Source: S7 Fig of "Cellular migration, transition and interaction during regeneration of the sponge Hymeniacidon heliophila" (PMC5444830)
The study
The authors cut explants of the marine sponge Hymeniacidon heliophila, insert paired glass coverslips into the cut and leave them in the sea for at least four days. Opening the explant and removing a coverslip with internal sponge tissue attached starts regeneration (time 0). They follow cell behaviour in this culture over the first 20 h.

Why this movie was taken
It shows a field containing predominantly basopinacocytes, the flattened epithelial cells that form the basal layer attached to the substrate. The culture lies in natural seawater at 18-20 °C, viewed from below through the glass on an inverted microscope. Single greyscale panel, apparently transmitted light; no fluorescent marker is mentioned for this movie. One frame every 10 min, 100 frames. The printed clock runs from 00:00:00 to 00:16:30; given the frame interval, it reads as days:hours:minutes, so 0 to 16.5 h. Scale bar 50 µm.

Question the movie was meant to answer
How do the cells of the basal layer, and the layer as a whole, behave over the hours after removal from the sponge?

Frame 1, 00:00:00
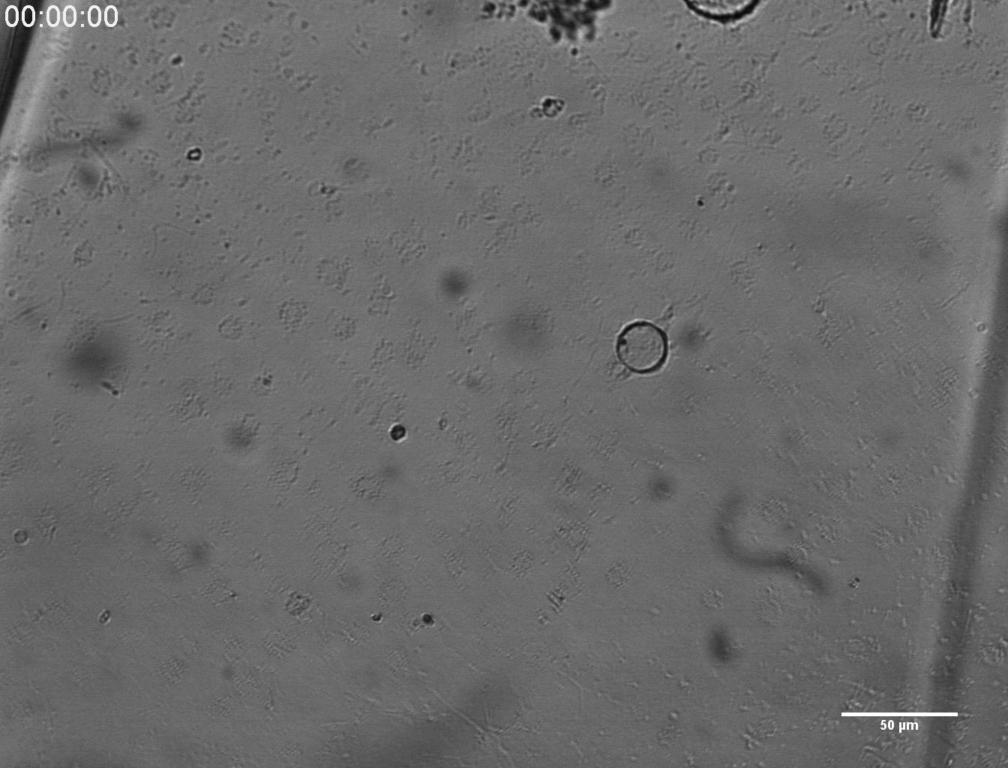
The basal layer of the sponge starts as a thin, continuous-looking sheet of basopinacocytes spread on the glass. These flattened epithelial cells normally attach a sponge to its substrate and set its apical-basal axis (PMC13582140). In the intact sponge the mesohyl, a matrix holding motile cells and siliceous spicules, lies above. In this kind of culture some regions carry only the basal layer (PMC13582140), so little mesohyl may remain over this field.

Each basopinacocyte is so thin that its margin is nearly invisible here. What marks it is a rosette of granules about 10-15 µm across, probably inclusions gathered around the nucleus where the cell is thickest. The rosettes sit apart from one another, tens of micrometres in places, as expected if broad, thin cytoplasm fills the space between them. Fine fibrils crossing the sheet may be matrix or cell-edge folds; one still frame cannot tell. The long, straight bodies at both sides are probably spicules, and the blurred dark bodies lie above the basal plane. A compact granular clump at one margin may be an aggregate of mesohyl cells. The sharply outlined sphere, about 20 µm wide, is unidentified.

Opening the explant separated this layer, grown on a coverslip inside the sponge, from the tissue on the other side of the cut. The movie tests whether its cells stay put, migrate or retract, and whether the sheet holds together. At time 0 I see no obvious gap or retracted edge, but motion cannot yet be judged.

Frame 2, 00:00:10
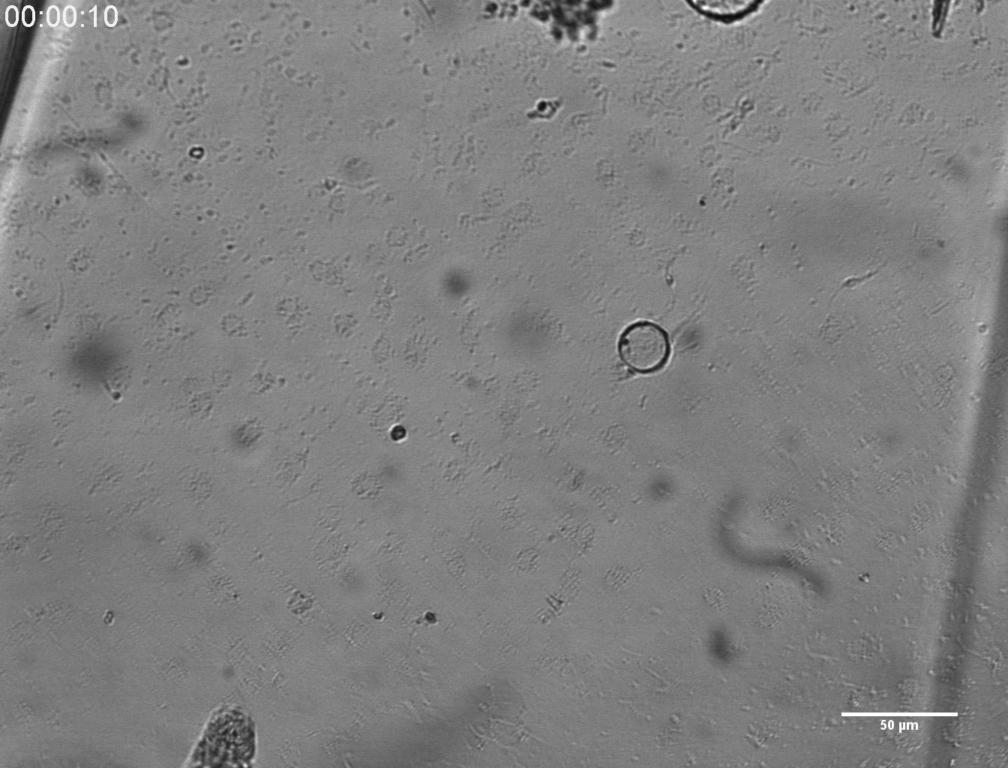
The basal sheet holds its place over these first ten minutes. Most rosettes I can follow stay within a few micrometres of their starting positions and keep their neighbours, and no gap or retracting margin opens. The basopinacocytes therefore remain attached after the tear, although ten minutes is too short to rule out slow migration. Inside several rosettes the granules have rearranged, probably carried by transport or cytoplasmic flow around the nucleus, so the cells look active while staying put.

Smaller cells change faster. A compact cell toward the upper middle has drawn out short pointed extensions, and a spindle-shaped cell with a thin trailing process now lies beyond the sphere. These are probably mobile mesohyl cells crawling along the layer, though a slight focus change could have sharpened them.

A densely granular body about 28 µm wide has entered at the lower edge. It could be a cell aggregate or a large protist; its later movement should help decide.

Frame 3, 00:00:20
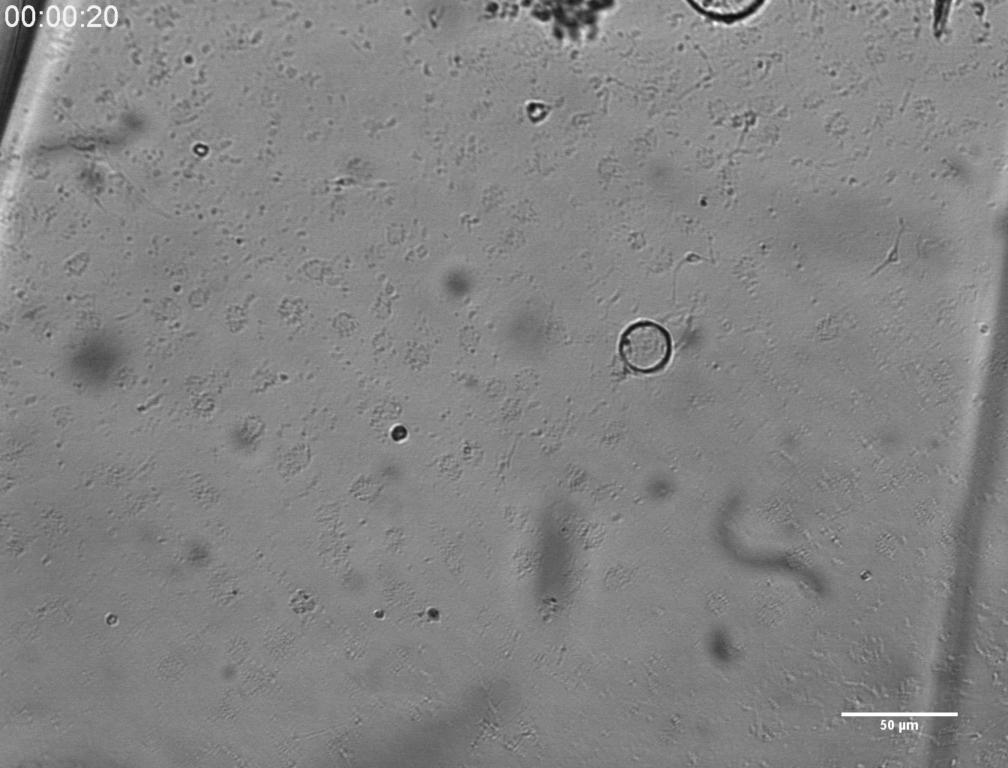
The basal sheet still holds: most basopinacocyte rosettes keep their places and neighbours, moving at most a few micrometres, and no gap opens. Their outlines loosen or tighten from frame to frame, so internal rearrangement continues without clear net travel.

The smaller cells are the ones moving. The spindle-shaped cell beyond the sphere has advanced roughly 20 µm, turned, and now has fine processes at both ends, while a cell just above the sphere has spread and put out long, thin extensions. The compact cell toward the upper middle has instead drawn in most of its points and rounded up, keeping one short point. Changing processes together with displacement, in sharp focus, favour real crawling over the focus shift I allowed for earlier. In other sponges, such cells patrol the mesohyl.

The granular body at the lower edge has gone within ten minutes, which favours a motile protist over a settled aggregate. A blurred, elongated body about 45 µm long now lies above the sheet; it may be the same organism, but the gap between frames leaves that unproven.

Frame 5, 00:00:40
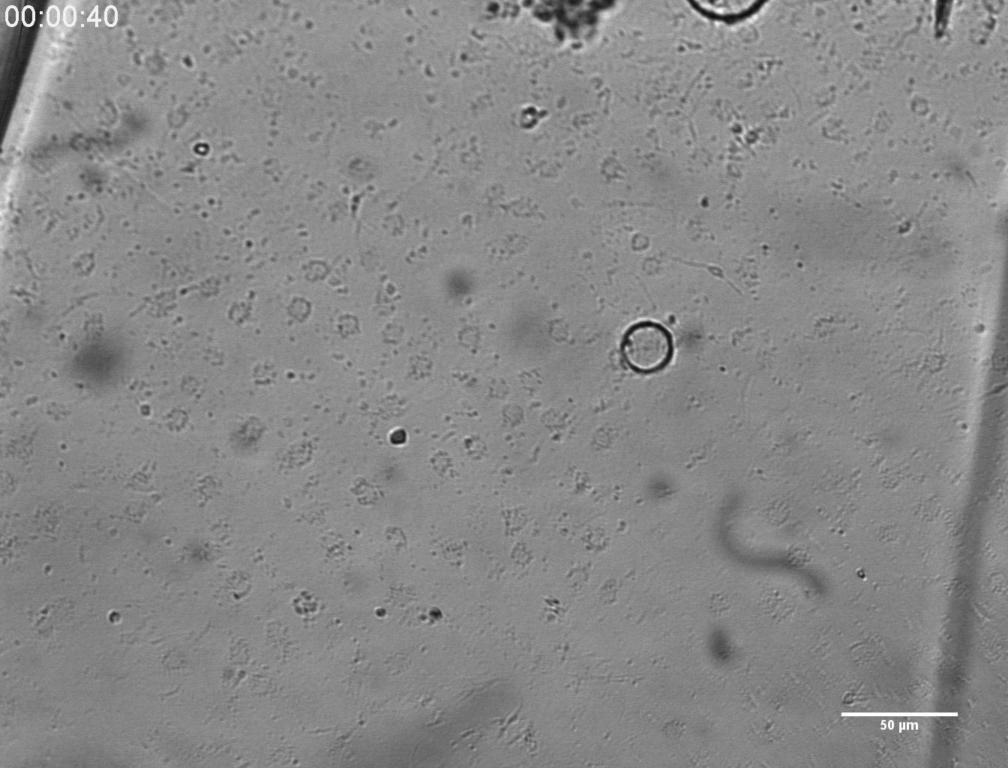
The basal sheet stays attached and intact: basopinacocyte rosettes again keep their neighbours, shift only a few micrometres, and no gap opens. Many rosettes now read as tighter rings around a smooth centre, which fits granules packed around a nucleus. The outline of the sphere, which is not part of the layer, darkens over the same frames, so a slow focus change probably explains at least part of this; thickening of the cell centres is unproven.

The mobile cells keep changing shape as they travel. The branched cell above the sphere has become a bipolar spindle with long processes at both ends, about 10 µm from where it was. The spindle cell farther beyond the sphere first moved roughly 13 µm, then lost its processes and became compact. Toward the upper left, another cell has turned from lying across the layer to a perpendicular, tailed form. Such cycles of extension and retraction probably reflect repeated actin-driven protrusion and release of adhesion during crawling.

The blurred elongated body was gone within ten minutes and left the rosettes below undisturbed, so it was a transient passer-by, not part of the layer.

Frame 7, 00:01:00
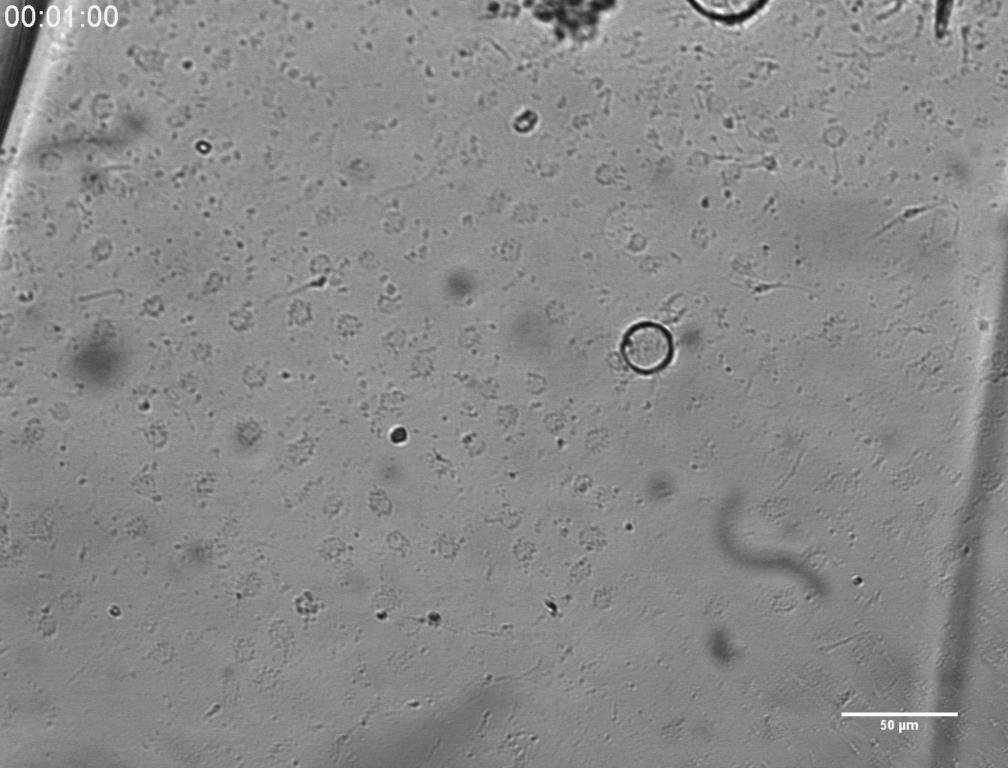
The basal sheet still holds with no gap opening, but some basopinacocyte centres now show slow net movement. A rosette near the left-hand spicule shifted the same way in both ten-minute steps, about 9 µm in all, while one in the lower middle moved about 8 µm in a different direction and many others stayed put. Such unlike directions rule out simple stage drift. Either whole cells creep, or nuclei and granules shift within cytoplasm that stays attached. One faint curved edge now stands 15-18 µm from a rosette above the sphere and may be that cell's margin, but the other margins remain invisible, so this stays open.

The mobile cells are several times faster. The upper-left cell probably covered 35-40 µm, about 2 µm/min, bending around to stop beside a rosette. Its body followed where its long process pointed, so that process probably leads, and my earlier "tailed" misjudged it. The spindle above the sphere also advanced, by about 20 µm, and now points a long process forward. The compacted cell farther out regrew processes, so its rounding was a temporary pause.

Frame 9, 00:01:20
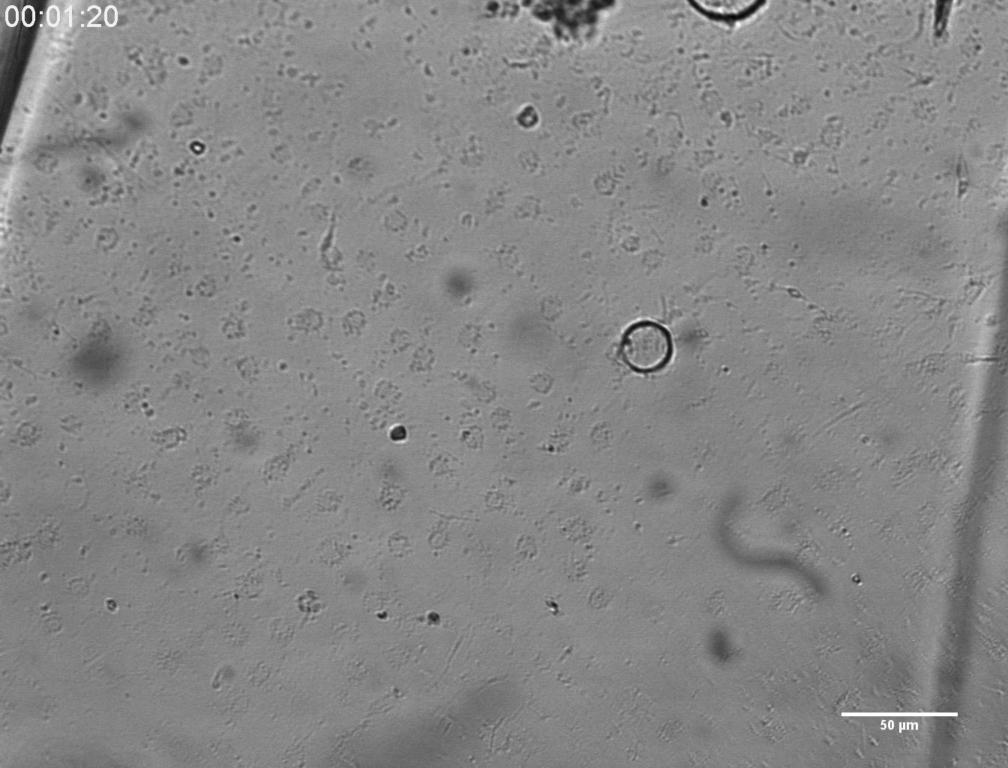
The basal sheet remains attached, but its cell centres are sliding past one another. Left of the sphere, two neighbouring rosettes move apart, from about 25 to 31 µm, without opening a gap. Another creeps several micrometres from beneath a blurred body that stays fixed above it, so the movement is real. Either the cytoplasm between centres stretches as nuclei and granules shift inside spread cells, or whole cells glide while keeping contact; I cannot see the margins to choose. A rosette that lengthens as it moves slightly favours internal deformation.

The mobile cells show how they steer. The spindle above the sphere advances about 14 µm along its forward process, mostly in the first ten minutes. The upper-left cell instead loses the process it had, extends a new one at a steep angle to it, and its body follows roughly 13 µm. A process therefore probably probes a direction rather than committing the cell to it, which softens my claim that it always leads.

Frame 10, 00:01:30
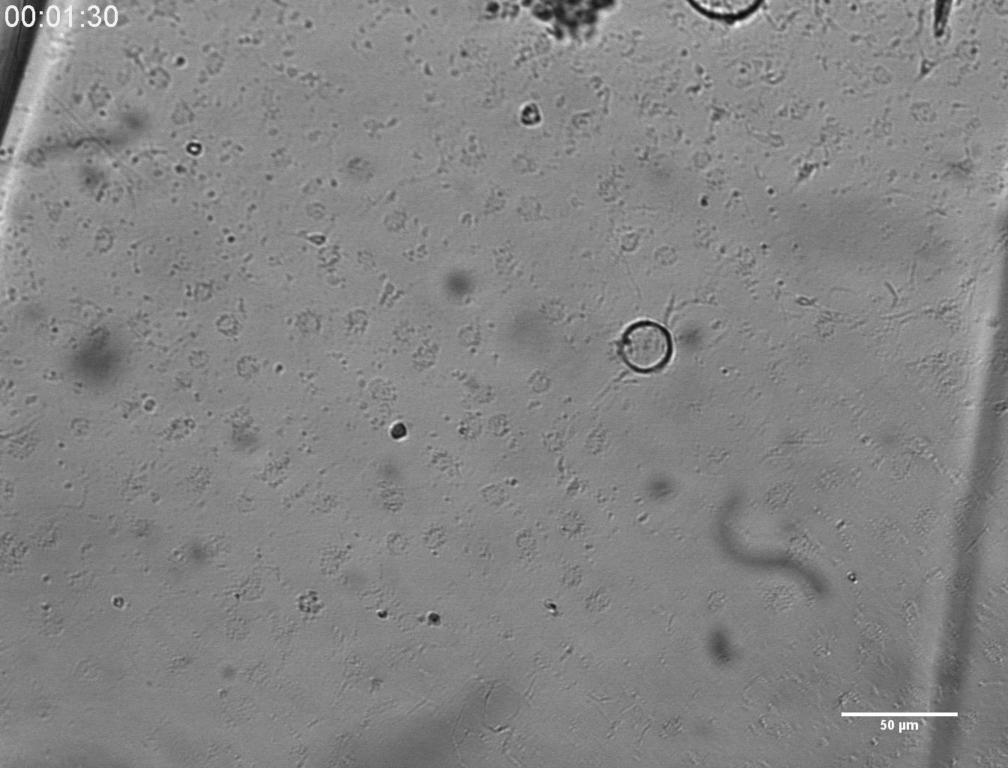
The basal sheet remains attached and continuous, with basopinacocyte centres still adjusting individually. Most rosettes shift by no more than a few micrometres, but one in the lower left, elongated at the last time point, moves about 6 µm in the direction its narrow end pointed and becomes less elongated. Its neighbours barely move, so this is not drift of the sheet; it supports local deformation during movement, but cannot separate a shifting nucleus from a gliding cell.

The upper-left mobile cell makes another turn. It withdraws its long process, shortens into a teardrop and points a new process, about 10 µm long, roughly at right angles to the old one. Its body shifts only about 6 µm and does not follow the lost process, strengthening the idea that processes probe before the cell commits.

Fine processes now radiate from the edge of the immobile sphere, one nearly 20 µm long. They probably belong to mobile cells hugging it, though the sphere may hide their bodies.

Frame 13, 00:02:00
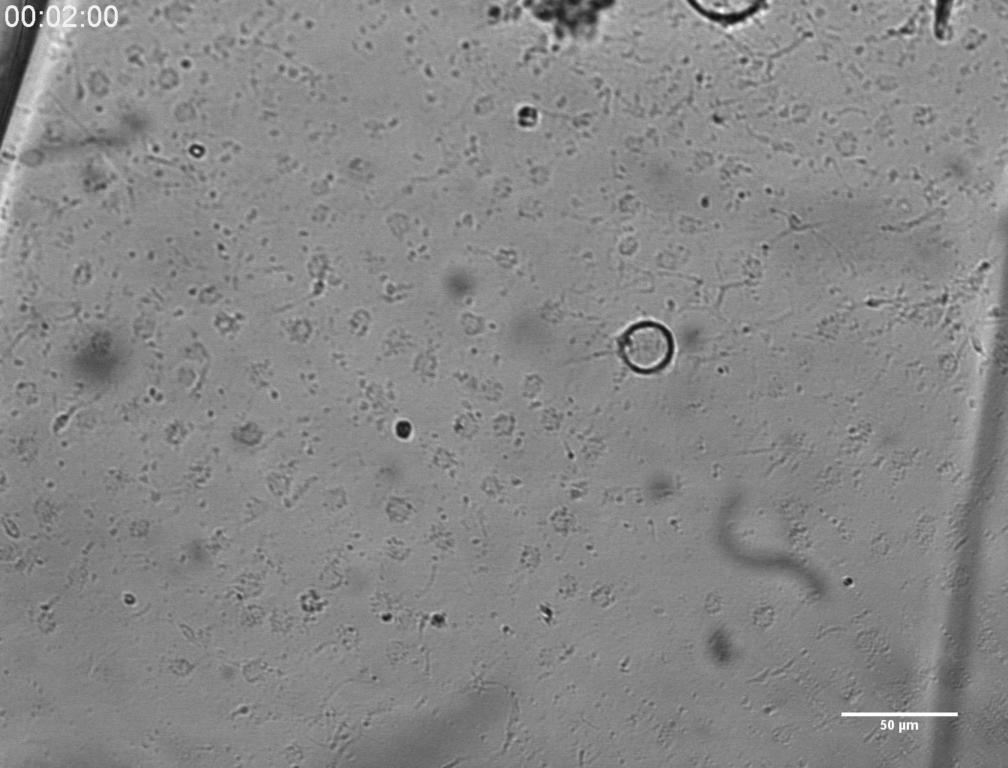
The mobile cells both probe with their processes and travel along them. Above and beyond the sphere, one cell first creeps with short extensions. A fine process about 30 µm long then appears ahead of it, and in the last ten minutes the body turns and moves about 11 µm toward that process, while other arms spread sideways. The cell probably anchored this process and pulled itself along, though at first the link to the body is hard to see. The upper-left cell does the opposite: it lengthens one process, then reappears on the far side of a rosette with another pointing elsewhere, if I have tracked it correctly.

Processes around the sphere branch, retract and extend into the open layer, supporting mobile cells there over fixed fibres.

The basal sheet still shows no gap beneath this traffic. Left of the sphere, two adjacent rosettes separate from about 12 to 17 µm, so basopinacocyte centres continue to rearrange within an attached layer.

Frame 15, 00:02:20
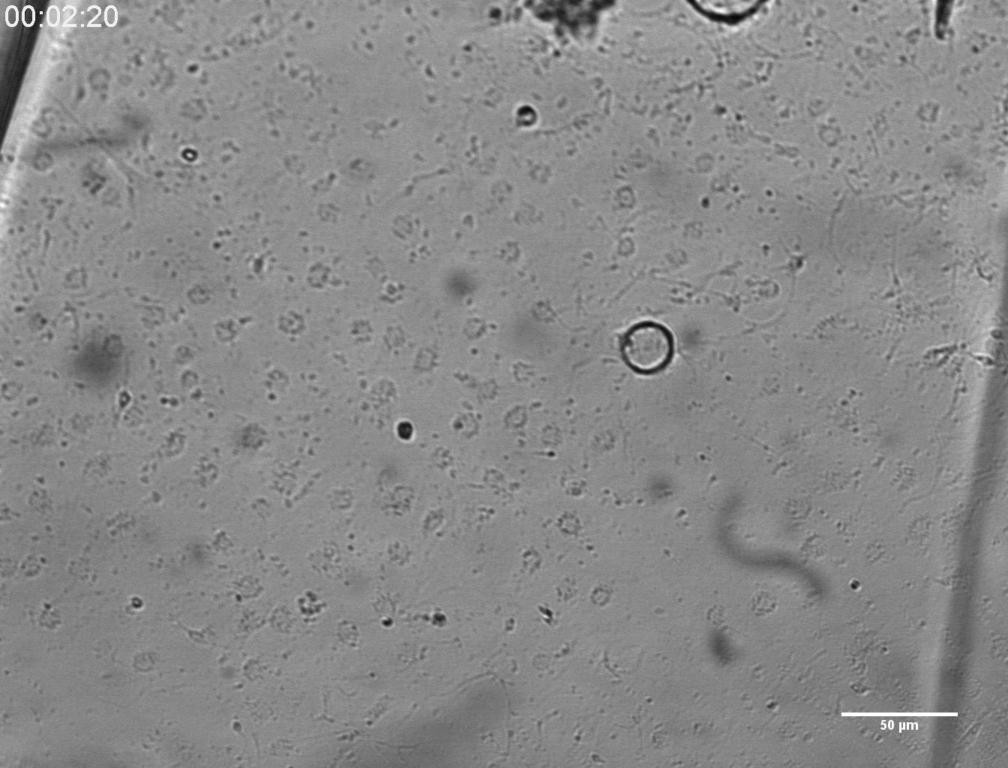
The basal sheet stays attached with no visible gap, and one basopinacocyte centre above and beyond the sphere makes a clear directed move. This rosette shifts about 10 µm, more in the first ten minutes, sliding past the sphere rather than closing on it, then lengthens. A faint arc now runs close beside it; this could be the cell's thin margin or a neighbour's process, so whole-cell gliding remains unproven.

The branched mobile cell nearby resets before moving on. It first loses its long arms and rounds up, shifting only about 6 µm, then moves another 12 µm or so and shows a thin, curved process about 40 µm long reaching toward the sphere. Withdrawing old adhesions probably frees it to choose a new direction.

The upper-left cell this time apparently follows its process, leaving its rosette and travelling about 25 µm in ten minutes before becoming compact; the rosette left behind barely moves. Mobile cells thus cross the layer without visibly dragging the basal cells. Near the right-hand spicule, their arrangement also changes, but I cannot link each cell between frames.

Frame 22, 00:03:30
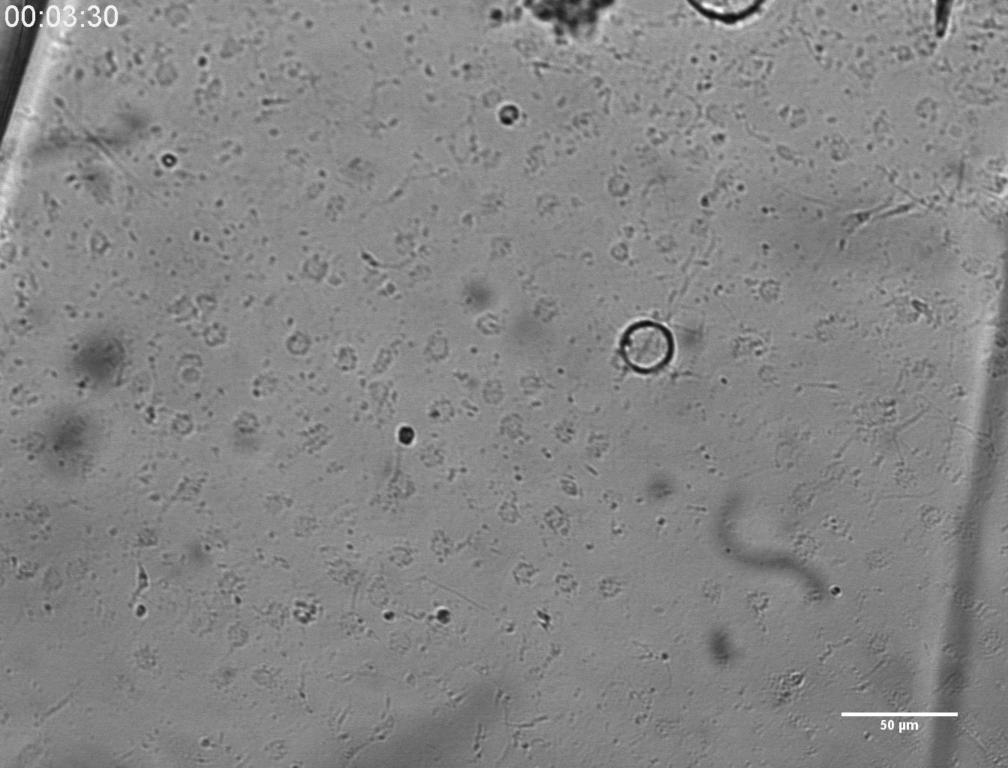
The basal sheet remains attached and shows no gap, and its cell centres look confined rather than migratory. The rosettes I can follow end this 70 minutes within about 10 µm of where they began, no farther than some moved in 20 minutes earlier. The rosette that had slid past the sphere promptly rounds up and then stays put. Another above the sphere closes on its neighbour by about 12 µm in 20 minutes, then moves most of the way back, if I have tracked it correctly. Such start-stop movement fits basopinacocytes jostling within a cohesive layer, but still cannot separate gliding cells from shifting nuclei.

The mobile cells rearrange much more. Above the sphere, their fine processes first form an arch nearly 100 µm across, probably several cells touching, then swing into steep strands, of which only short pieces remain at the end. Near the right-hand spicule, branched cells appear late, with processes tens of micrometres long. These contacts are evidently temporary.

An elongated body about 45 µm long appears twice at distant places, then vanishes, supporting a swimming visitor, probably a protist.

